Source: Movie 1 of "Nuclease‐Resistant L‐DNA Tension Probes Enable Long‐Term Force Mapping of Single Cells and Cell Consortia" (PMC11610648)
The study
The authors make DNA tension probes from L-DNA, the mirror-image form of natural D-DNA, and compare them with D-DNA probes under cells in serum-containing medium, which contains nucleases.

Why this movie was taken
To compare the two probe types in the same geometry. Cells (probably fibroblasts, as in the matching figure; species not stated) sit on glass coated with duplex probes carrying the integrin ligand cRGDfk and a fluorophore-quencher pair. Unzipping the duplex (about 12 pN) separates dye from quencher irreversibly and gives fluorescence. Imaging is probably TIRF, as in that figure. After the title card, the left panel is D-DNA and the right panel L-DNA, in false colour (dark blue/purple low, yellow/white high). Below each is a plot of fluorescence intensity against distance (µm), presumably along the white line. A clock is printed in each panel (09:30 in the last frame); its units are not given, probably h:min. Scale bars 10 µm.

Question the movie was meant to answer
How does the fluorescence under and around cells compare on the two probe surfaces over time?

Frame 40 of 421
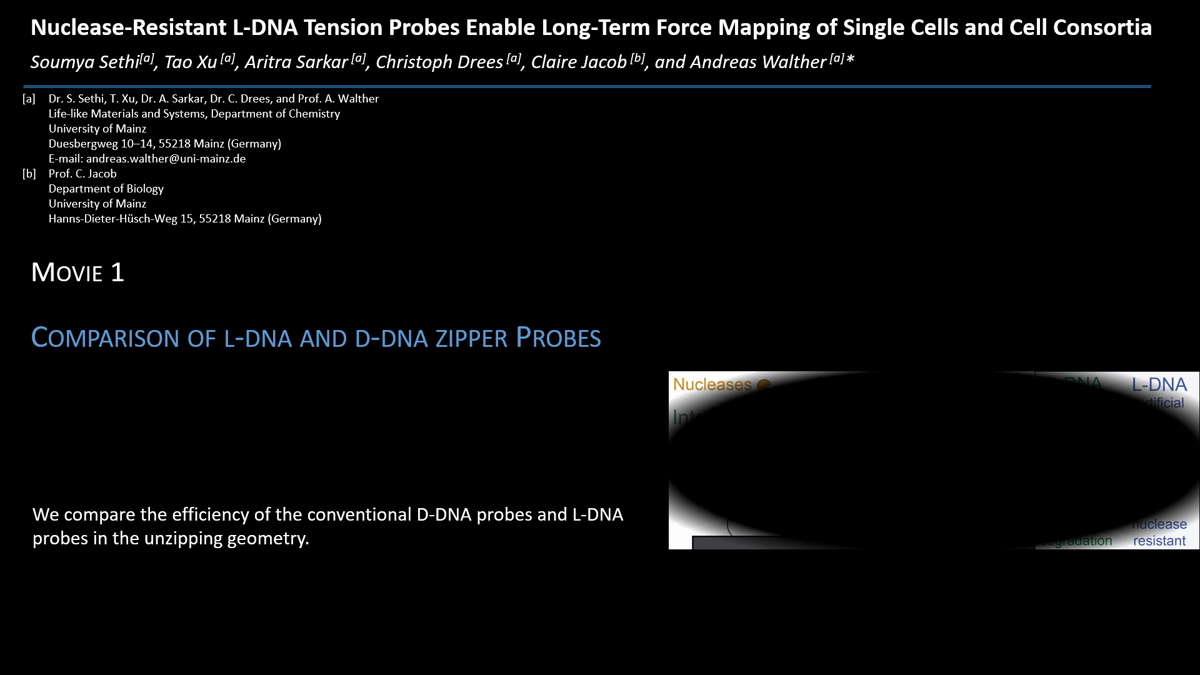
Cells adhering to this surface grip cRGDfk, the ligand on each probe, through integrins. Inside the cell, talin and other adaptors couple integrins to actin, and actin flow and myosin contraction pull on the bond, most strongly in focal adhesions, as known from other work. A probe pulled beyond about 12 pN unzips, separating dye from quencher. Because that step is irreversible, fluorescence should record accumulated pulling, not the force at that instant, and may persist after an adhesion has moved on.

Serum, and possibly the cells themselves, also supply nucleases. These enzymes recognise natural right-handed D-DNA; its mirror image, L-DNA, fits their active sites poorly but should have the same duplex stability and unzipping force. Cutting D-DNA could free dye from quencher without any force, raising signal even where no cell pulls, or could strip dye or ligand away and lose signal. The comparison therefore asks how much of the signal is traction and how much is probe damage. Signal confined beneath cells would favour traction; a rise in cell-free areas would favour degradation.

No cells or probe fluorescence are shown yet: this is the title card, its partly hidden scheme labelling L-DNA "nuclease resistant". The state of adhesion and of the probes cannot yet be judged.

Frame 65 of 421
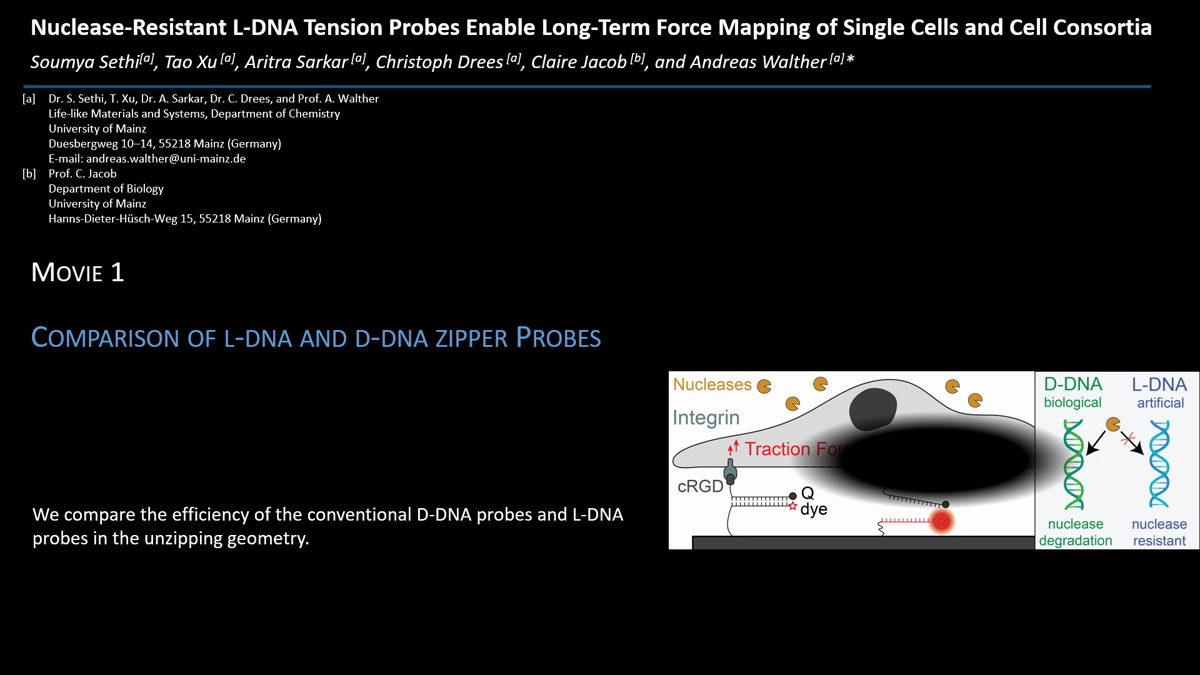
No living cell is shown yet; the title card's scheme is emerging and shows how the authors think the probe works. Integrin holds cRGD on the strand that carries the quencher, while the dye strand is anchored to the glass. Ligand and anchor sit at the same end of the duplex, so traction opens base pairs one after another, which is why a force as low as about 12 pN suffices. The opened probe is drawn with its dye strand still on the glass and glowing, so fluorescence should mark where a cell pulled, even after it leaves. Each rupture also probably costs the cell that ligand anchor.

Nucleases are drawn in the medium around the cell, attacking D-DNA but blocked from L-DNA. This is the authors' model, not yet evidence. By this layout, cutting the quencher strand could brighten a probe without force, whereas cutting the dye strand near its anchor could release dye and dim the surface.

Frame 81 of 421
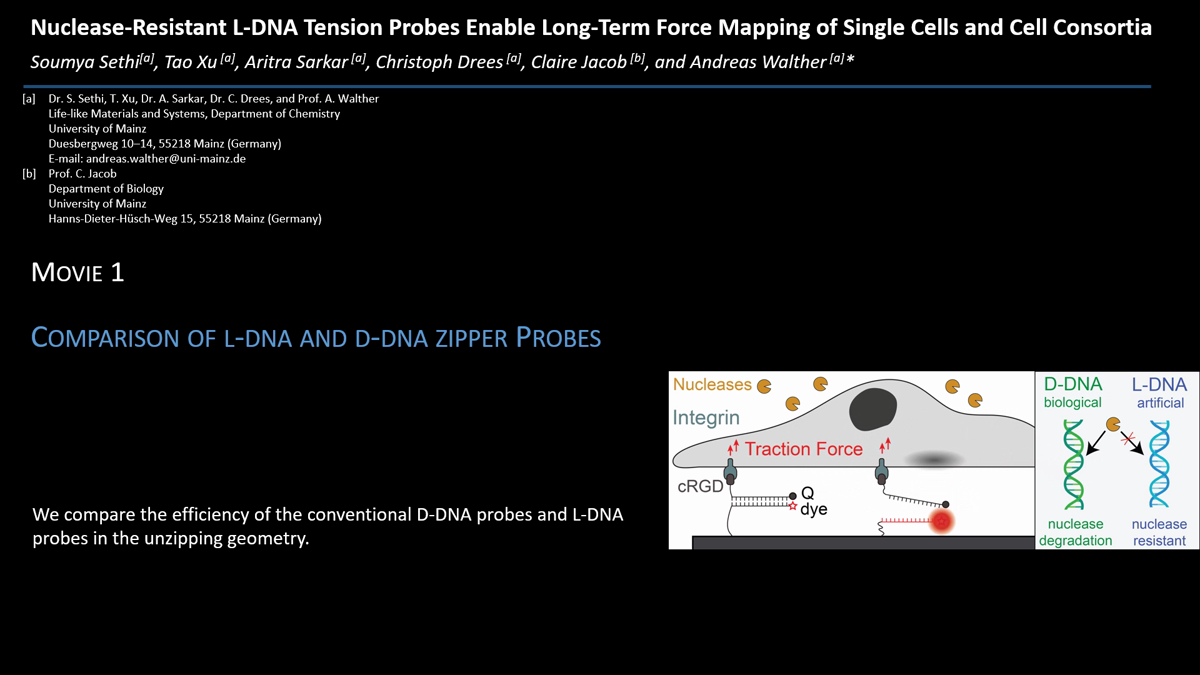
No living cell or probe signal has appeared yet, so nothing about adhesion or probe damage has changed; the title card has only uncovered more of the authors' scheme. A second integrin is now visible, pulling upward and still holding the quencher strand by cRGD after the duplex has opened. This supports the earlier point that each rupture costs the cell an anchor: the integrin keeps its ligand but loses its link to the glass, so that bond can no longer bear load. To keep pulling, the cell would have to engage fresh probes or a stronger anchor; in CHO cells, 12 pN tethers alone did not support adhesion and extra fixed ligand was added (PMC5109487). Here adsorbed serum proteins could play that part, which is a guess, as is later uptake of the detached strand.

The scheme also suggests another weakness of D-DNA: the dye strand left behind is single-stranded, and nucleases that cut single strands could release its dye, erasing part of the force record. L-DNA should keep that record longer. The recordings must test this.

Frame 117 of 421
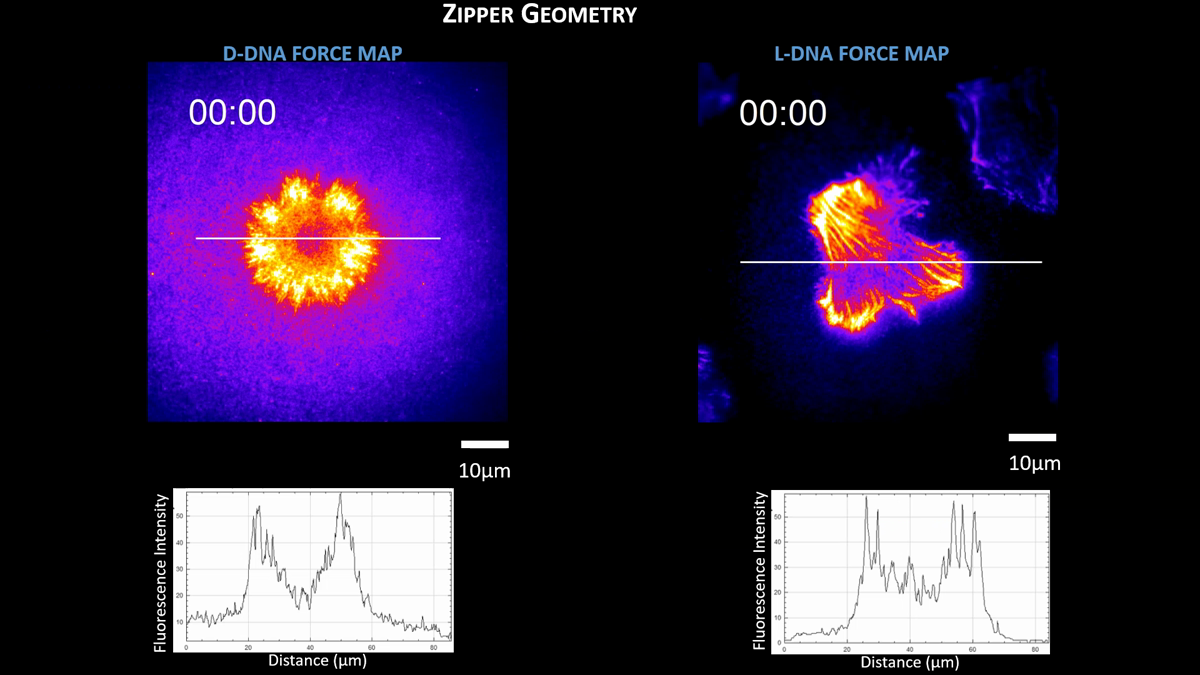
Cells on both surfaces have already pulled hard enough to unzip probes when the clock starts, so 00:00 is not the start of adhesion. The D-DNA cell has opened probes in a ring of short radial spikes around a dimmer centre, as expected of a round, evenly spreading cell whose peripheral adhesions are pulled inward by actomyosin. The L-DNA cell pulls mainly at three lobes, where long streaks point inward, probably along stress fibres; because opening is irreversible, they may also trace where adhesions slid or the edge advanced. The shape difference may simply reflect spreading stage, with one main cell per surface.

Peak signals are similar, about 55 units, but cell-free D-DNA already reads roughly 5–15, against about 1–5 for L-DNA. Force cannot explain glow where no cell is evident, so early nuclease cutting is plausible, yet incomplete quenching or differing probe density could also produce it. A rising background would favour cutting.

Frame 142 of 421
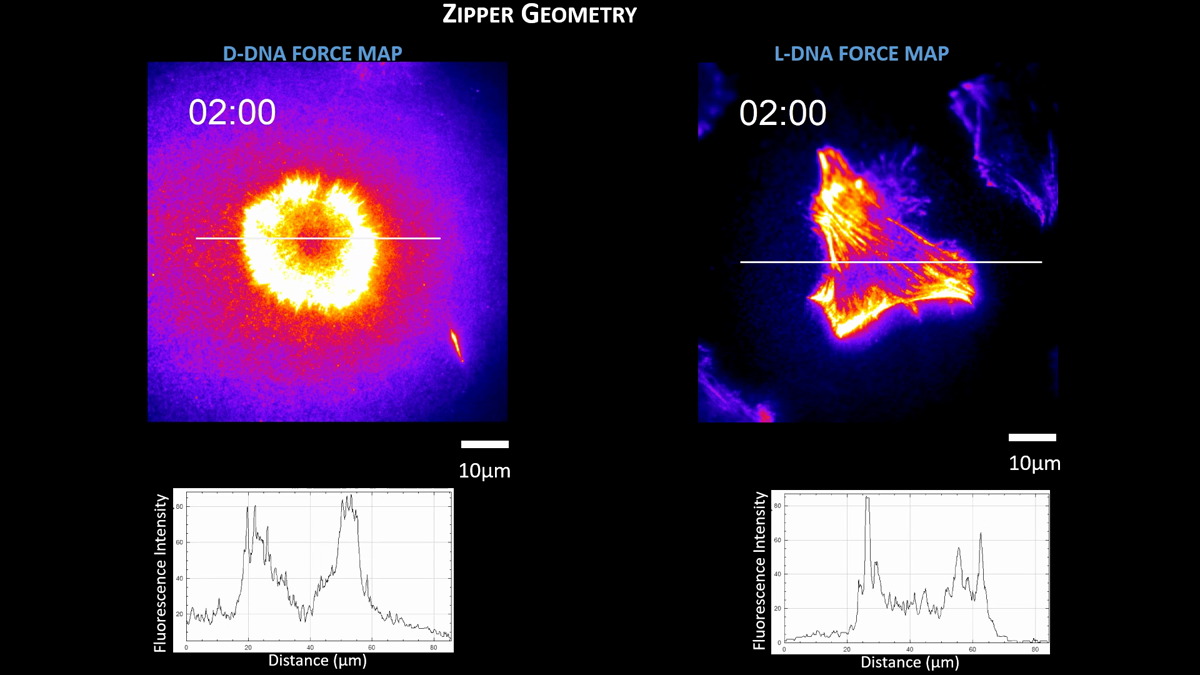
The cell-free D-DNA surface is now losing its quenching, the rising background that would favour nuclease cutting: glow left of the cell climbs from about 12 to 20 units, while bare L-DNA stays near 1–5. Traction cannot open probes where no cell is evident. The cell's own centre barely brightens, from about 19 to 21, which argues against a general illumination change. The D-DNA ring also brightens from about 55 to 75–85 with little spreading, so its adhesions probably keep unzipping fresh probes in place, though cutting beneath the cell could contribute: in some cancer cells membrane-bound DNase separates dye from quencher at the contact without force (PMC7763046).

On L-DNA, the upper lobe extends a pulling tip from 01:30, and the lower lobe sharpens into corners joined by concave edges, as expected when contractile actin cables concentrate load at a few adhesions. The left cable reaches a flat top near 85, probably the recording's ceiling, so stronger pulling there would not show. The cell interior holds at about 22 units and the old streaks in the upper lobe stay bright, as an irreversible record should.

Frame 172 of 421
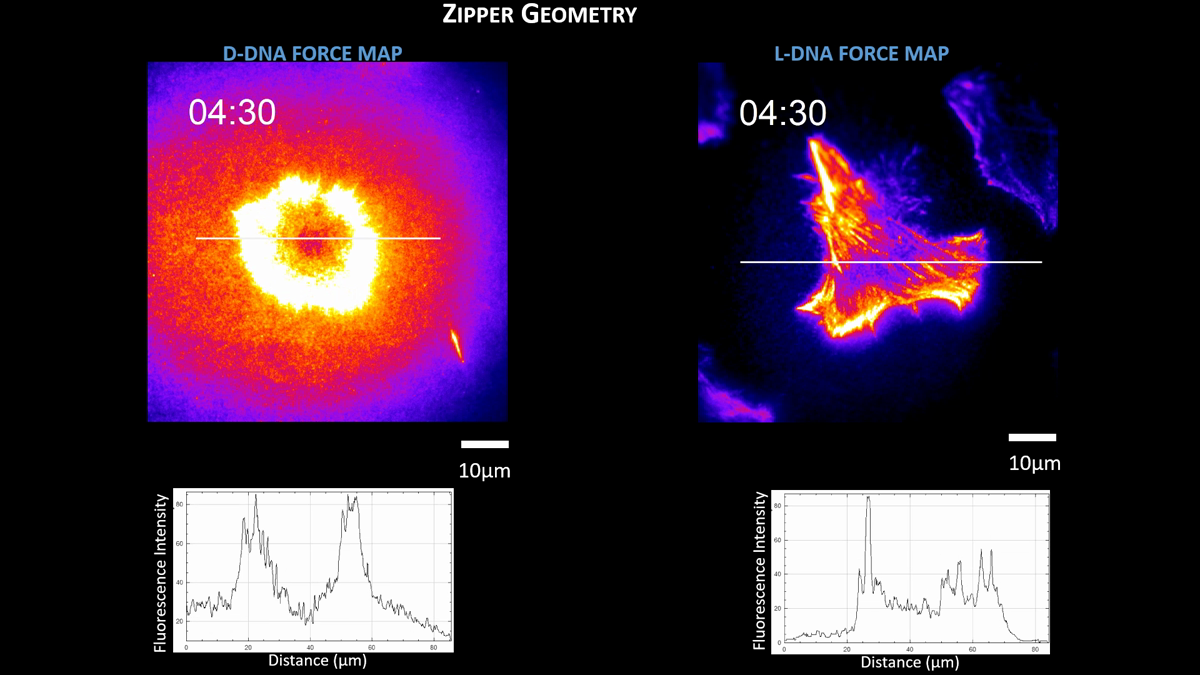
The open D-DNA surface keeps losing its quenching, again without a matching rise beneath the cell: bare surface left of the cell climbs from about 20 to 29 units, while the cell centre stays near 20. The centre, level with its surroundings at 02:00, is now darker than they are. A general illumination or focus change should have brightened both, so soluble nuclease cutting looks more likely, with the cell body perhaps shielding the probes under it. Dye loss there could also contribute. The ring still peaks near 80–85, but that is the recording's probable ceiling, so further unzipping could be hidden. The cell itself only pushes a small corner outward at its upper left.

On L-DNA the bare surface stays near 1–5, so traction remains readable. By 03:00 the right lobe has built a second pulling tip, which advances roughly 5 µm by 03:30, and the lower-left corner has sharpened outward. The older inward streaks in the upper lobe now fade while its outer cable brightens, suggesting load shifts to newer, peripheral adhesions. Unzipping may be irreversible, but the opened-probe signal does not last indefinitely, perhaps through bleaching, dye-strand loss or re-pairing with a quencher strand.

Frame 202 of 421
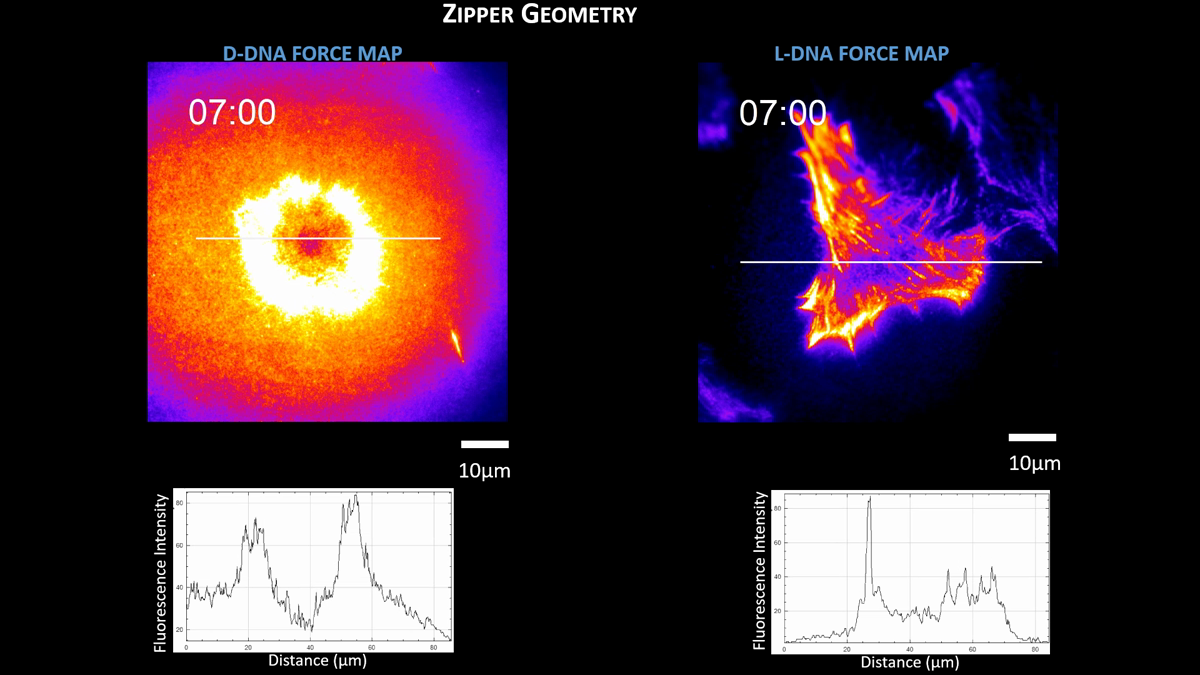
Nucleases are probably still opening D-DNA probes, and traction is becoming harder to pick out. Bare surface left of the cell rises from about 29 to 38 units, while the cell centre stays near 20–24, which again fits shielding by the cell body. The left side of the ring falls from about 85 to 72, which may be fluctuation, or signal loss through bleaching or nuclease release of dye. Traction there now stands only about twofold above background, down from roughly threefold.

On L-DNA, bare surface stays near 1–5, and new pulling remains legible. The upper lobe forks by 05:00 and its tips thicken by 05:30, and the lower-left corner grows fresh spikes from 06:00, probably new focal adhesions under protruding edges. From 06:00 faint probe opening appears between the right lobe and the upper-right neighbour; by 06:30 it forms a fan from the neighbour, and by 07:00 streaks line this cell's concave edge. Either cell could be pulling there, since the probe does not identify its owner.

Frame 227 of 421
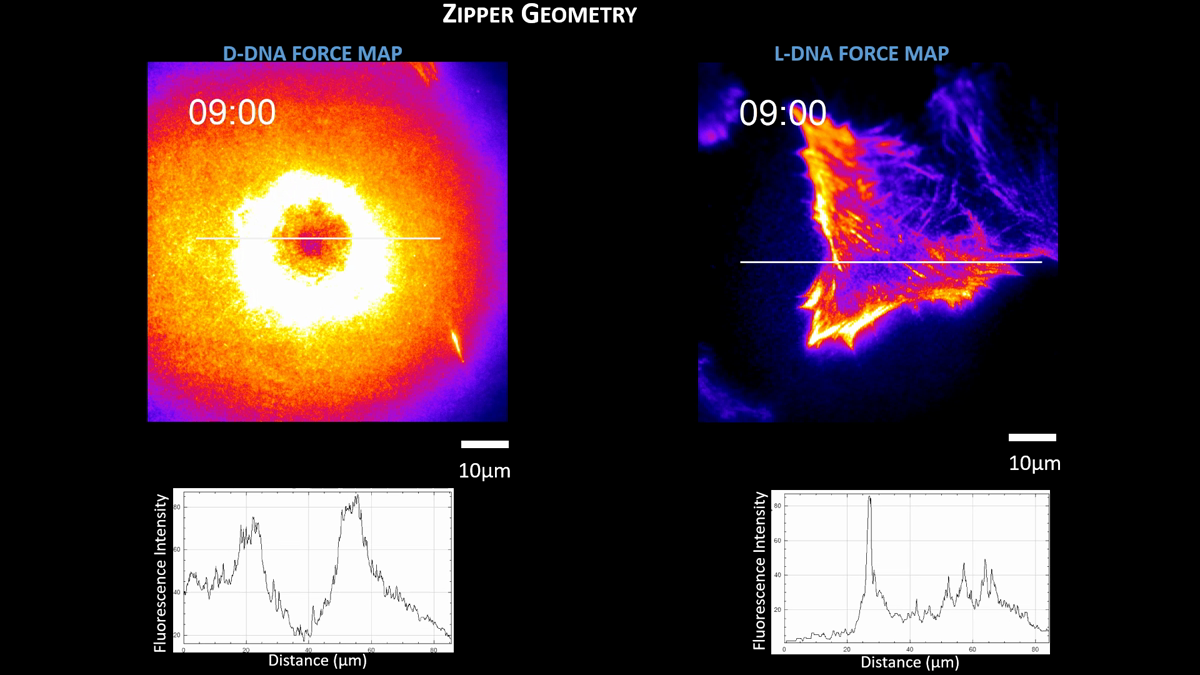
The L-DNA cell is turning its concave right side into new pulling edge while its left side stays anchored. Between 07:30 and 08:00 the right lobe sends out a tip about 7 µm long, which then holds its place and thickens. From 07:30 the faint fringe beside the upper lobe brightens, and from 08:30 strong spikes fan from that lobe into the gap. By 09:00 a second spike from the right lobe reaches toward the neighbour. Actin probably protrudes first and new integrin adhesions then pull, because probes report only loaded contacts, although some streaks may be the neighbour's. The left cable holds its position, consistent with stable adhesions. Bare L-DNA away from cells stays near 1–5.

On D-DNA, bare surface left of the cell rises to about 46 while the centre stays near 20, as continued cutting with shielding predicts. The left ring rebounds to 80–84 before returning to about 75, so its earlier fall was probably fluctuation, not a lasting loss of signal. The saturated ring widens and its upper-left corner blurs, but added background could mimic spreading.

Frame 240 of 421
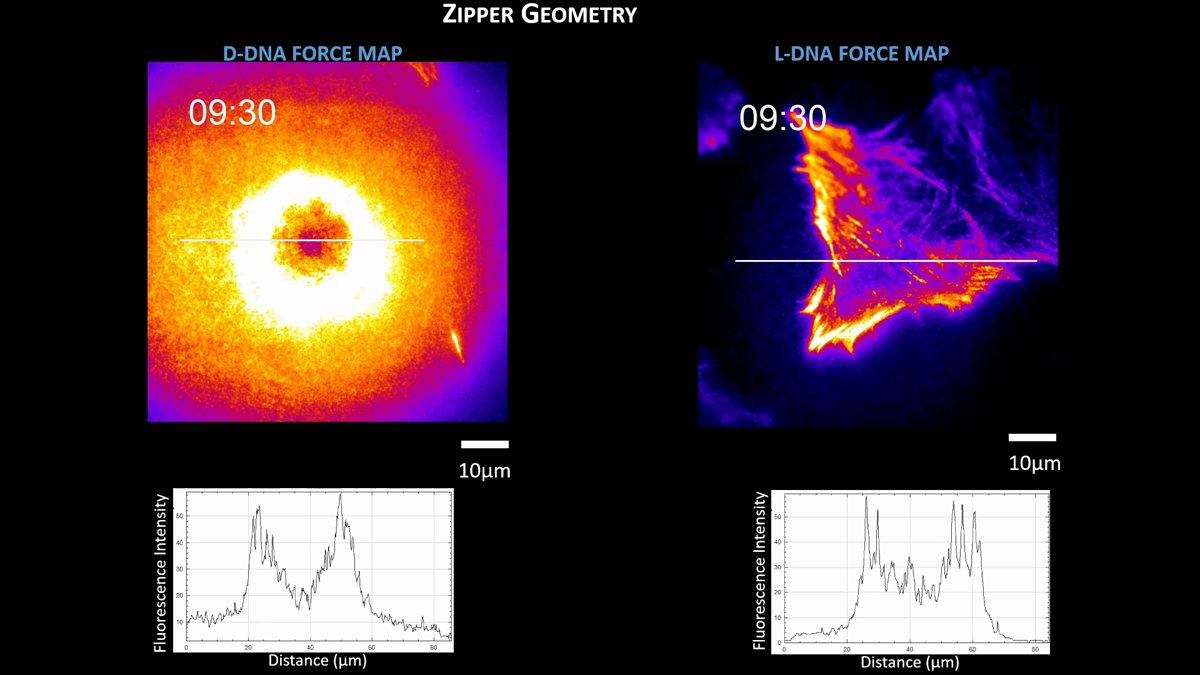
Both cells keep their final adhesion pattern at 09:30, so the apparent drop in probe signal is not recovery or release. The force maps stay bright while both plots return to profiles like those at 00:00, so the plots have apparently restarted and no longer describe these cells.

Before that restart, the 09:30 D-DNA profile still has bare surface left of the cell near 46, ring peaks of about 76 and 85, and the centre near 20. Traction stands only about 1.7-fold above background on the left and at least 2.2-fold on the right, where the peak is probably clipped, as continued nuclease opening of unpulled probes would produce. The glow fades toward the field edge, but it has risen by about the same factor, 3.6 to 4, beside the cell and far from it since 00:00. That fits field-wide opening under uneven illumination and gives no sign that the cell is the nuclease source.

On L-DNA, the left cable peaks near 85 over 1–5 on bare surface. The upper lobe's spikes lengthen slightly into the gap, probably as new adhesions take load. With one main cell per surface, this supports nuclease resistance but does not test it directly.

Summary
Cells grip cRGDfk through integrins, and actomyosin pull above about 12 pN unzips the probe, separating dye from quencher. Nuclease cutting could do the same without force. By 00:00 both main cells had already opened probes. The D-DNA cell pulled in a peripheral ring and largely kept that pattern; its ring reached about 75–85 units by 02:00, the top being the recording's probable ceiling. Around it, bare D-DNA brightened from about 12 to 20 at 02:00, 38 at 07:00 and 46 by 09:30, while the cell centre stayed near 20. Nucleases probably opened these unpulled probes. The L-DNA cell pulled at three lobes and along concave cables. It kept its left anchorage while new tips formed at the right lobe by 03:00 and 08:00, the upper lobe forked by 05:00, and streaks spread into the gap toward its neighbour from 06:00 to 07:00. Bare L-DNA stayed near 1–5, so these changes remained readable, although older streaks in the upper lobe faded after about 02:00, making the map less than a permanent record.

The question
Fluorescence on L-DNA stays confined mainly to cells, whereas on D-DNA it also rises across cell-free surface. Traction peaks end near 76–85 on both, but they are probably clipped near 85, so the forces cannot be ranked. Bare surface left of the cell ends near 46 on D-DNA and 1–5 on L-DNA. D-DNA contrast therefore falls from about four- to sixfold at 00:00 to about 1.7-fold on the left of the ring and at least 2.2-fold on the right, while L-DNA contrast at the left cable stays above tenfold. The movie answers the comparison clearly for these two fields (frames 142, 202 and 234; the plots at 240 have restarted). It answers the cause only partly. Nuclease cutting fits best: the background rises by a similar factor all over the field while the cell centre does not, so a general illumination change is unlikely. But there is no nuclease-free control or cell-free field, one main cell per surface, and possible differences in probe density or illumination. The same paper's movie of collective migration points the same way, with a broad glow lacking cell outlines on D-DNA and cell-shaped signal on L-DNA.

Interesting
1. The D-DNA cell's centre stays near 20 while its surroundings brighten past it. The cell body may block nuclease access, or dye may be lost there. The same paper's D-DNA hairpin movie also shows a dark zone beneath the cell inside a bright surround, so the pattern recurs, but it does not separate the two causes. Shielding is moderately likely. Adding DNase and fluorescent dextran of similar size would test access; labelling the dye strand with a second, unquenched dye would reveal loss.

2. On L-DNA the older streaks in the upper lobe fade from about 02:00 to 09:30, despite irreversible unzipping, while the lower lobe stays bright. Bleaching, strand loss or re-pairing could explain this; bleaching alone should dim both lobes unless new pulling refills the lower one. The fading is clear, its cause is not. Varying the imaging interval and adding free quencher strand would separate these.

3. The D-DNA cell stays ring-shaped while the L-DNA cell builds lobes and new tips. Cutting the quencher strand may remove cRGDfk and limit stable adhesion, but spreading stage or cell-to-cell variation could explain it. My confidence is low. Many cells with labelled paxillin, compared on both surfaces with and without nuclease inhibition, would test this.

